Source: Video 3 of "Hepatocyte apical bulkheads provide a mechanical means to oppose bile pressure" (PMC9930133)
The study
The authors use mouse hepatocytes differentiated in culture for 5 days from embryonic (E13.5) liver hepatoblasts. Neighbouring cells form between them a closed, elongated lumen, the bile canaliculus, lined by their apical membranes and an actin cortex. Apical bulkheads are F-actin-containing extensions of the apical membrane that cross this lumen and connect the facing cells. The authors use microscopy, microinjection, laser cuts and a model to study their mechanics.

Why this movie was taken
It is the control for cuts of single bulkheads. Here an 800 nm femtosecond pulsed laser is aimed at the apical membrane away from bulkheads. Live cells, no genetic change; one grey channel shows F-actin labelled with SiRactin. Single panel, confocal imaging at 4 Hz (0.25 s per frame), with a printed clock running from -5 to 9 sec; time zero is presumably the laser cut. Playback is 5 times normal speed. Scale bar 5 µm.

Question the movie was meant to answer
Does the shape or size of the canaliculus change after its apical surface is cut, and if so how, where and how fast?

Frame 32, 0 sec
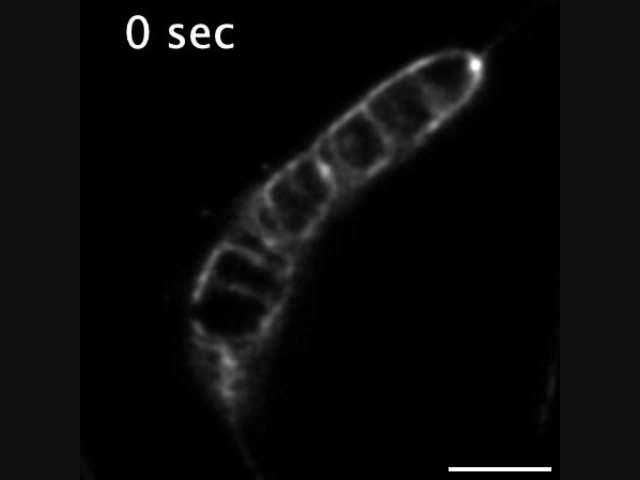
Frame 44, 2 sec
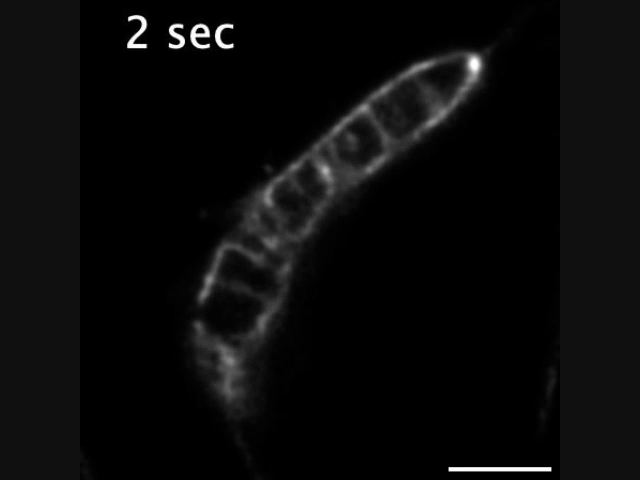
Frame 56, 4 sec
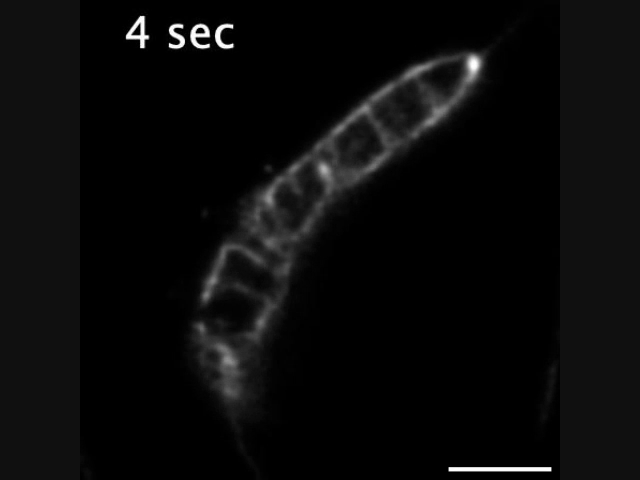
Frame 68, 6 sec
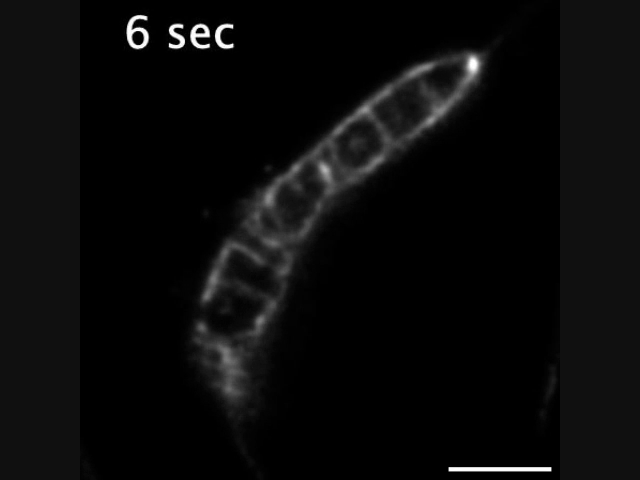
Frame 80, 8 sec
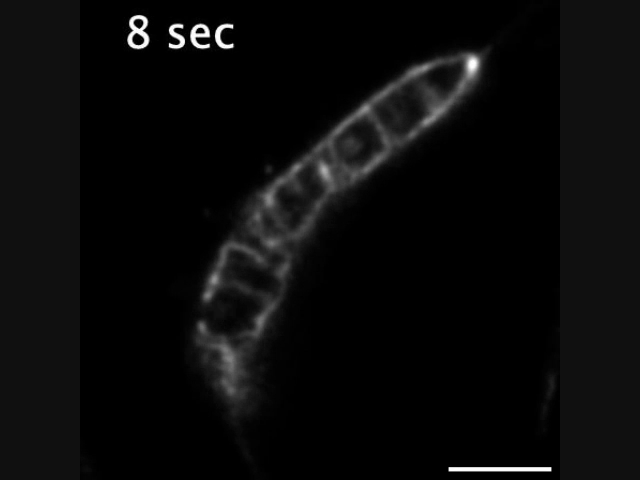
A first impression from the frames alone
The breached canaliculus stops at a partly deflated, still open shape. Seen: narrowing slows after about 2 sec and nearly stops by 6-9 sec with the lumen wide open, while the F-actin gap remains visible. Inference: a hole in the apical wall probably opens the lumen into the cut cell's cytoplasm, not to the outside, so lumen pressure would fall only to the pressure inside that cell. Other explanations are membrane resealing beneath the actin gap, a rest shape set by cortex and bulkhead stiffness, or the limited volume the cut cell can accept. Each predicts a different end state, and this movie cannot separate them.

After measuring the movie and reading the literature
Punctured bile channel deflates partway, then nearly stops
In this one movie, a tiny bile channel between two liver cells loses roughly 27 to 31% of its width within seconds of a laser piercing its wall and then almost stops shrinking while still open, which the source paper already reports and explains by pressure evening out with the inside of the cell.

A bile canaliculus is a pressurised slit between two hepatocytes. This movie pierces its apical wall away from the bulkheads. The first reader noted that the lumen deflates only partway and nearly stops while still open. That is right for this movie; the cause cannot be tested in it, because there is no dye, membrane marker or second cut.

The cut falls between file frames 29 and 30. On a line approximating the authors' kymograph, width falls from 3.51 to 2.42 µm, 31%. Narrowing slows from 0.23 to 0.02 µm/s and fits an exponential with a time constant near 2.3 s. All three cleanly measured compartments behave alike, losing 27-31%. Three other lines had edge errors and are not used. The stop is incomplete: area in the focal plane ends near 79% and still falls by 0.55% per second, faster than before the cut. The F-actin gap stays about 1 µm long. A distant mark moves by less than a pixel, though a nearby dot dims, so a small focus change is possible.

The levelling is not universal in the movies: it appears in one of two that deflate. Video 5, a bulkhead cut that leaks, is still narrowing at 0.07-0.09 µm/s when recording ends. Video 4, without a leak, stays within 1%.

The paper already reports this. Fig. 4a plots this very movie levelling off, and Fig. S3 gives before and after widths for about 11 canaliculi. The Appendix says shrinkage is quick, then slow, then stops within seconds. It weighs membrane healing against equal pressure, and reports that second cuts made after stopping changed little. The authors conclude that lumen and cytoplasm pressures are equal and take the stopped shape as the rest shape of their model (model in Fig. 5). This supports the reader's main inference, and argues against resealing with trapped pressure. It also shows that 'rest shape' is not a separate alternative: it is what remains when pressures match. The reader's proposed second cut was already done, although the result is given in words, without a count or plot.

One narrow question remains. If the cut cell has little room, its own pressure could rise and leave the assumed rest shape slightly inflated; a second cut of the same wall could not show this. Nothing in the pixels favours it. The searches found no other canaliculus puncture study. The finding is real, in one movie, and already published with its explanation.

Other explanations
1. Membrane reseals under the open F-actin gap and traps pressure: not excluded by this movie, because F-actin does not report membrane. Against: the authors' second cuts changed little (words only). About 0.08.
2. Rest shape set by cortex and bulkheads: not a true rival; it is the shape reached when pressures match, and the authors use it as such.
3. The cut cell has limited room and its pressure rises to meet the lumen: also ends in equal pressure, and a second cut of the same wall would be equally silent. Untested; as a meaningful contribution about 0.12, overlapping with the main explanation.
4. Leak to the medium: no sign of it; the marked cut is on the lateral apical wall. No dye, so not excluded. About 0.03.
5. Drift, focus or bleaching: a distant streak moves under 1 px and intensity is flat; Video 4 shows no change by the same method. A dimming dot leaves a small focus change possible. About 0.03 as the cause of the levelling.

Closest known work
PMC9930133 (source paper; passages opened): same movie, observation and explanation, plus the second-cut test. Left over here: a time constant of about 2.3 s, a residual decline and a ~1 µm gap that stays open, from one movie; these are measurements, not a new finding.
PMC8329733 (Belicova 2021; opened by keyword only): discusses inner pressure and bulkheads; the keywords found no puncture experiment.
PMC10481669 (bulkheads in cholestasis; opened by keyword only): no match for ablation, collapse, deflation or rupture.
Eight searches (titles and abstracts only) returned no other canaliculus puncture study.

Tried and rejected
Gap closure as a sign of repair: none by 9.75 s; a fixed box had suggested partial refilling (4.9 to about 13) because the wall moves through it. 
F-actin entering the cut lumen: signal rises 2.9 to about 10, but neighbours also rise as they narrow (7.9 to 19 and 15.9 to 22), so no claim. 
Plateau in Video 5: absent on 3 of 3 lines. 
Area at threshold 40: segmentation fails in Video 3. 
Dot used as drift mark: dims and is lost late. 
A check returned no output; its checks were rerun as checks (threshold test for Videos 3 and 5 only).

